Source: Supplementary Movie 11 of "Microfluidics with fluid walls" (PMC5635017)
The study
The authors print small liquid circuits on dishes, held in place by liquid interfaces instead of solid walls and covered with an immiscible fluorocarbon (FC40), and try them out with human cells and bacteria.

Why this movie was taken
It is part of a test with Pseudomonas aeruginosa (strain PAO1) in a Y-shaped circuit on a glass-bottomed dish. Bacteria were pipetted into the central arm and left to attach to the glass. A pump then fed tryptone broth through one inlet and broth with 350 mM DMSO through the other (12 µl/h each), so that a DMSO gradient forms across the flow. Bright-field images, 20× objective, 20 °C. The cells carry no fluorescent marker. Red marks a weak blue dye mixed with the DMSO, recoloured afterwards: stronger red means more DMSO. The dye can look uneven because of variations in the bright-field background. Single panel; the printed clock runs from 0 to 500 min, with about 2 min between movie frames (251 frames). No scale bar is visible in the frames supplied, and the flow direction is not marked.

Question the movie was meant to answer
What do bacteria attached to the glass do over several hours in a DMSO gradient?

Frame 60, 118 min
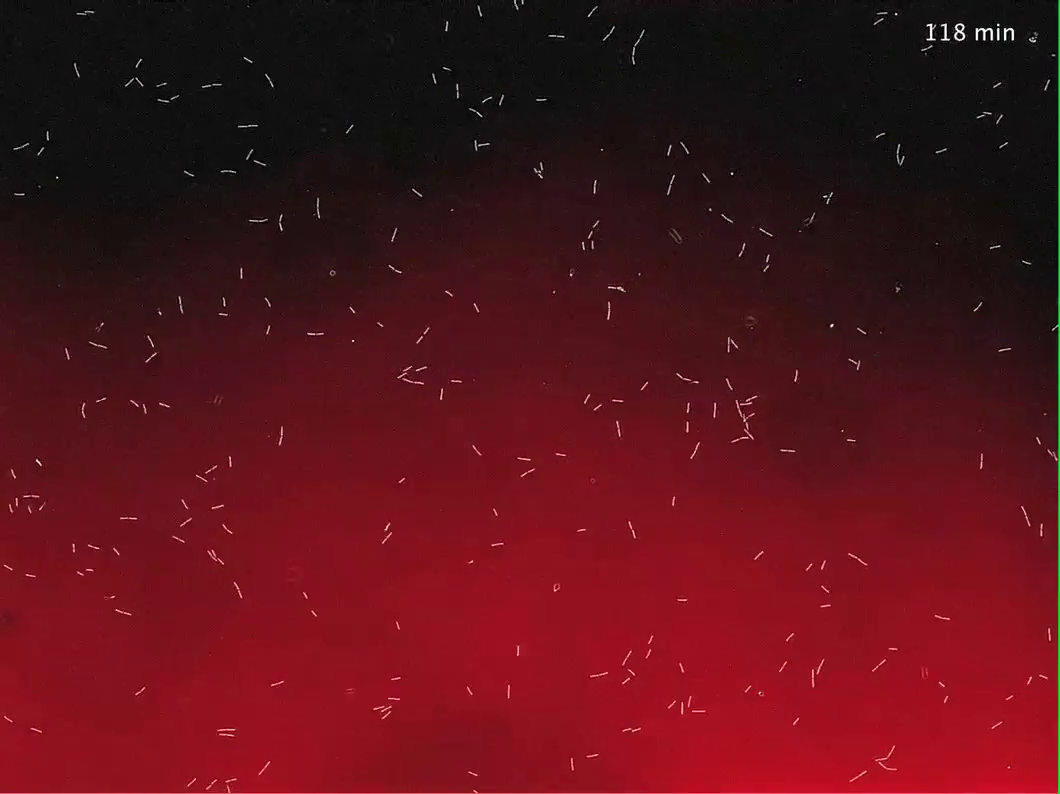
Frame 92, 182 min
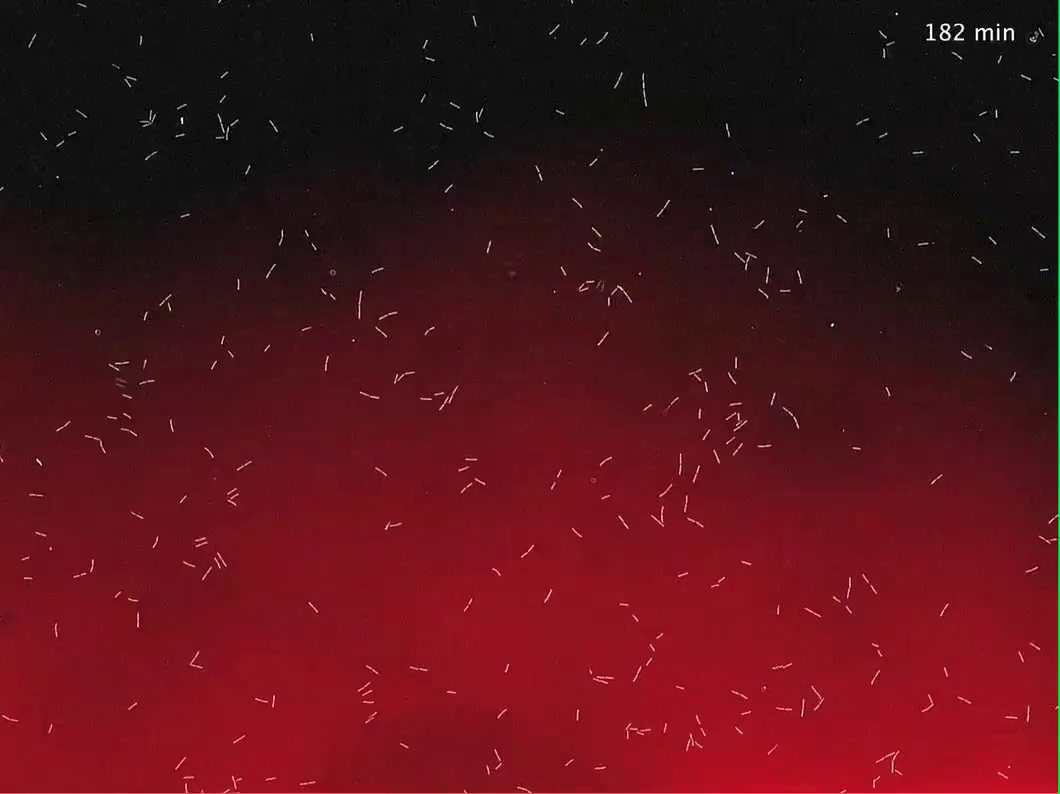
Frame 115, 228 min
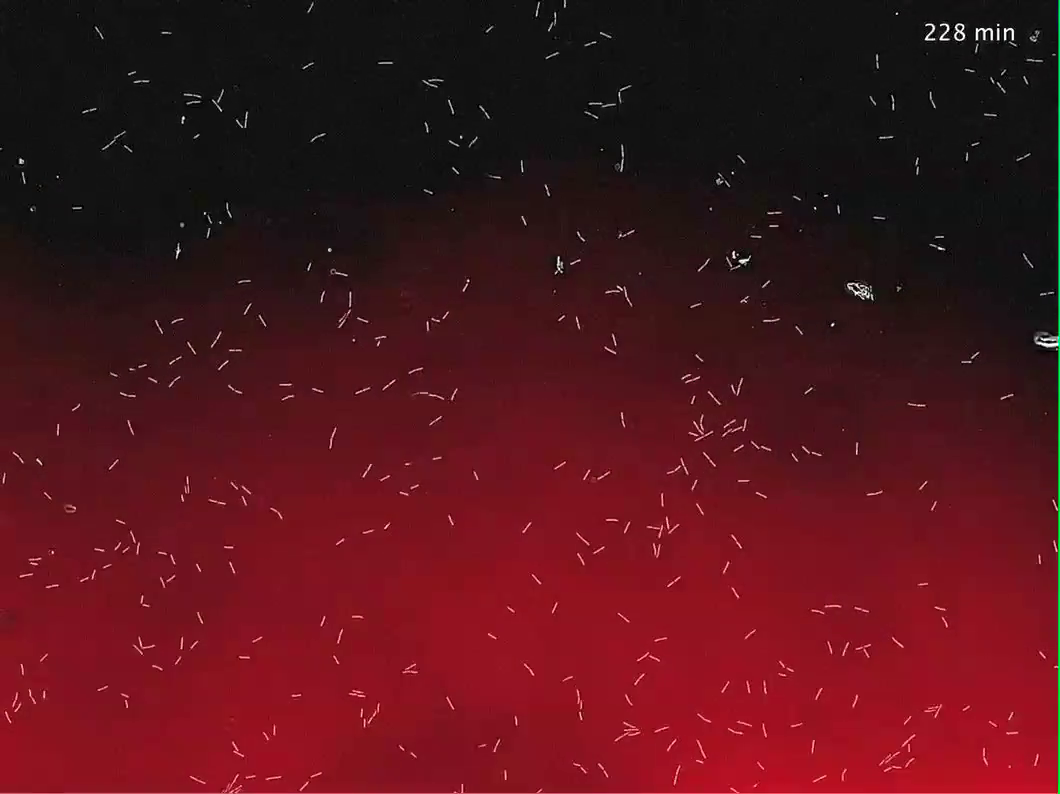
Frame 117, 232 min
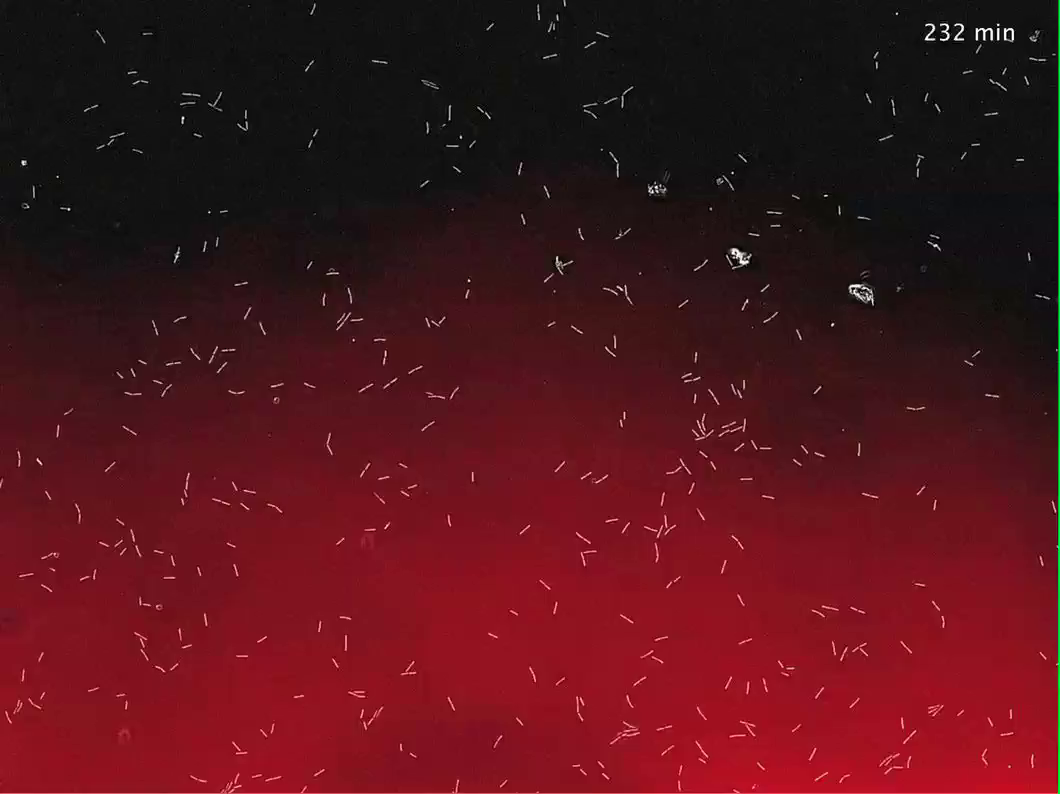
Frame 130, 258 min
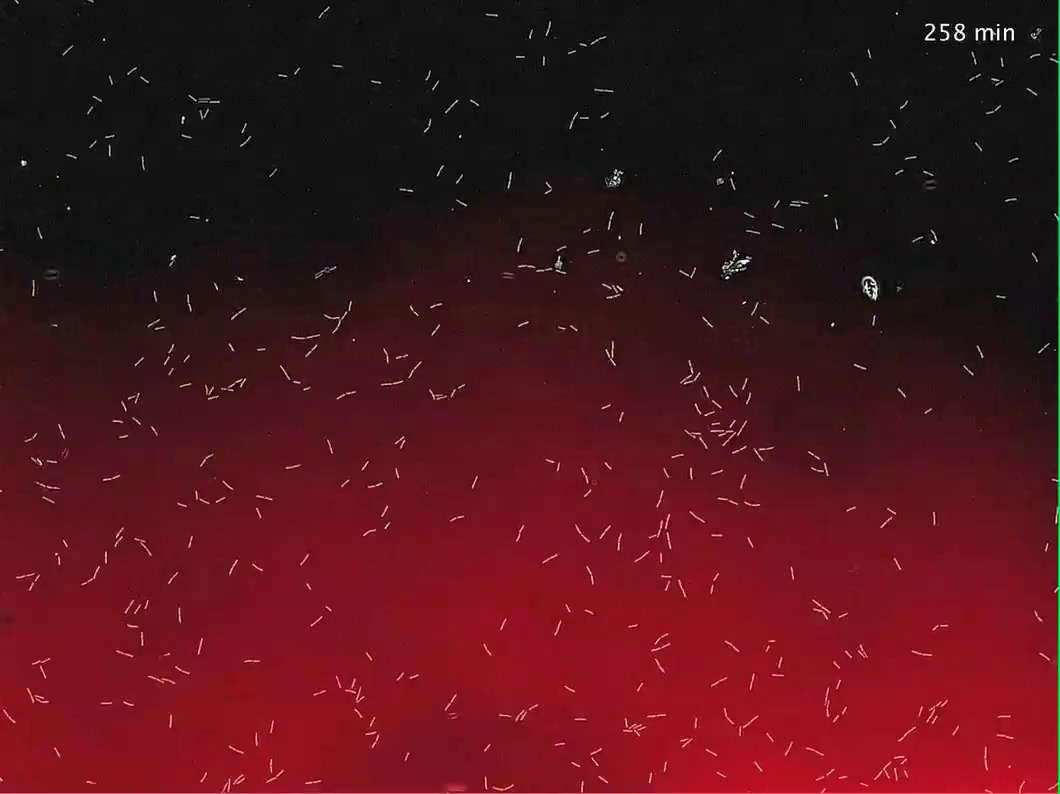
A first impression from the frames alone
Low-DMSO numbers lag for hours by more than slow crawling seems able to explain, then catch up in rate. From the counts in the notes, the low-DMSO third stays level at 118-182 min, takes about one in ten of the new cells at 182-228 min, and gains only about a third at 276-370 min while the other thirds gain more than four-fifths. From 370 to 450 min all thirds grow at similar rates. Mean creep is about one cell length per hour, and the low third is many cell lengths deep, so by rough inference crawling out should remove only a small fraction of its cells in 94 min. Slower division, more detachment or less landing in low DMSO is therefore likely to matter, with crawling as a smaller part. The direction is unexpected because DMSO at this dose is a solvent stress that would more readily slow growth than favour accumulation. It also means the rising share of cells in DMSO (52% to 60% to 70%) is not in itself a measure of chemotaxis.

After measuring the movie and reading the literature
More bacteria leave glass where DMSO is low
In one field of view, bacteria on the DMSO-poor side grew and divided as fast as those in DMSO and lost few to crawling, yet their numbers lagged for hours while individual cells were seen to leave the glass about twice as often; this counted leaving covers roughly a third of the lag, and whether DMSO, crowding or the local surface is the cause is untested.

Two limits come first. The cause cannot be tested: there is one field and no control movie. And directly counted departures cover only about a third of the lag.

The lag itself is real. From 118 to 370 min the low, moderate and high-DMSO thirds grow at 0.167, 0.286 and 0.383 per hour; high minus low is 0.215 [0.153, 0.285]. Two details of the first report fail: at 118-182 min the moderate third is equally slow, and the later catch-up is partial (0.32 against 0.46 and 0.41 per hour at 370-450 min).

The first reader's central argument, that crawling is a minor part, holds. Cells drift toward DMSO by roughly one to one and a half cell lengths an hour, but those leaving the low third are largely replaced from above. Undoing every tracked net crossing raises its count at 450 min from 227 to 242, or 295 with no credit for inflow; matching the high third needs 631.

Of the reader's three alternatives, slower division is excluded: elongation is 0.618, 0.621 and 0.613 per hour, and length halvings, counted separately, are 0.64, 0.64 and 0.67 per cell-hour. Less landing is small: about 0.03 against 0.04 real landings per cell-hour.

Leaving the glass remains. With the third hidden, 27 of 34 low, 7 of 14 moderate and 19 of 34 high automated events were real departures. Corrected rates are 0.136, 0.056 and 0.058 per cell-hour, low minus high 0.077 [0.032, 0.126]. Against this, raw losses overlap between thirds before 276 min, the second scoring batch showed little difference in validity (11/14 against 10/14), and all scored departures fall far short of the losses that division minus growth implies. So either many departures are missed or division is overestimated alike everywhere. An earlier impression that new daughters leave preferentially did not survive testing.

Why cells stay better in DMSO is open. Sparse cells leave at similar automated rates in every third, on few events, and the difference is largest among crowded ones. This would fit the reported help of PAO1 neighbours (PMC7042694), but crowded events are the least reliably scored. At fixed height, redder parts of the field gained proportionally less, not more, which speaks against dye level as the driver.

The source paper (Fig. 5, Supplementary Fig. 8) plots movement bias and speed, not regional numbers. Its trajectory-based claim is untouched. The rising share of cells in DMSO in this movie is mostly not crawling, so it should not be read as a measure of chemotaxis.

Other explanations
1. Crowding rather than DMSO sets retention (about 40%). Automated losses 118-370 min with 0-1 neighbours: 8/48 h, 8/44 h, 7/38 h (equal, but few); with 7 or more: 0.121, 0.090, 0.058 per cell-h. PAO1 neighbours are reported to help cells stay (PMC7042694). Against: with similar counts at 118 min (73, 90, 75) high already grows faster over 118-182 min; with 2-3 neighbours there is no clear trend (0.157, 0.108, 0.163); crowded events in the high third were often false (11 of 20 real, low 13 of 18).

2. Local surface, shear or serum-coating patchiness (about 30%). One field; position and DMSO inseparable; conduit printed with serum medium. Patch growth ranges 0.21-0.55 per h in the bottom row and -0.11 to 0.37 in the top two rows. At fixed height, less-red halves grew more than redder halves at 130-230 px (5.6 to 82.7 against 10.3 to 46.6 cells over the movie), 180-330 px (5.6 to 104.1 against 10.6 to 138.7) and 230-400 px (8.0 to 134.0 against 20.0 to 218.9): against dye level as driver. Against this rival: the near-monotonic trend over eight bands.

3. Crawling out explains the whole deficit (under 5%): contradicted by crossings.

4. Slower division in low DMSO (under 3%): contradicted twice.

5. Less landing as main cause (about 5%): real landings estimated at 9 low and 22 high over 118-370 min, too few for a shortfall of that size, though they add to it.

6. Detection or dye artefact (under 5%): object, area and cell-equivalent counts agree. The dye edge retreats with time, perhaps background correction, so 'low DMSO' is nominal.

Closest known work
Nearest: PMC7042694 (opened in passages; Lee et al. 2020). PAO1 and PA14 surface numbers modelled as division against detachment; PAO1 attachment said to help neighbours attach and stay, attributed to exopolysaccharide. Same: retention as well as division sets surface growth. Differs: uniform medium, no gradient, no DMSO.

PMC9734745 (opened in passages): twitching up antibiotic gradients, with cell numbers differing across the channel because cells in high antibiotic detach or die. Differs: toxic compound, opposite side loses cells.

PMC11371657 (opened in passages): twitching chemotaxis; notes counts change by detachment, attachment and division. No comparison across a gradient in the passages read.

PMC5635017 (source, opened): movement only.

What is left as new: in one DMSO-gradient field, equal division but about twice the scored departure rate on the low-DMSO side. Not found in ten searches' titles and openings. The 2016 paper cited as ref. 29 was not found and was not read.

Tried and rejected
- Departures soon after division: dropped. Track age was 20 min or less in 17 of 60, 27 of 69 and 17 of 62 losses, against 30-32% of all cell-frames, so no clear enrichment.
- 'Gains are equal' from automated events (39, 61, 67): replaced after the eye check showed only 12 of 42 were real landings.
- Start/end events by nearby cell: too density-dependent.
- Loose local-area score: sample pictures showed false events.
- Area-equivalents in a check included bottom-edge debris in the high third; later counts exclude large objects and the bottom 14 px.
- Stage drift: largest single-frame median shift under 1 px; not subtracted, since the median includes real crawling.
- Order and blinding: source passages were fetched in checks, before tracking. Eye scoring was by one reader on unlabelled crops (82 losses, 42 gains); a few crops repeat the same place (a check and a check batches overlap by event neighbourhood), one first-batch crop shows the clock, and one second-batch event was a debris ring, scored false.

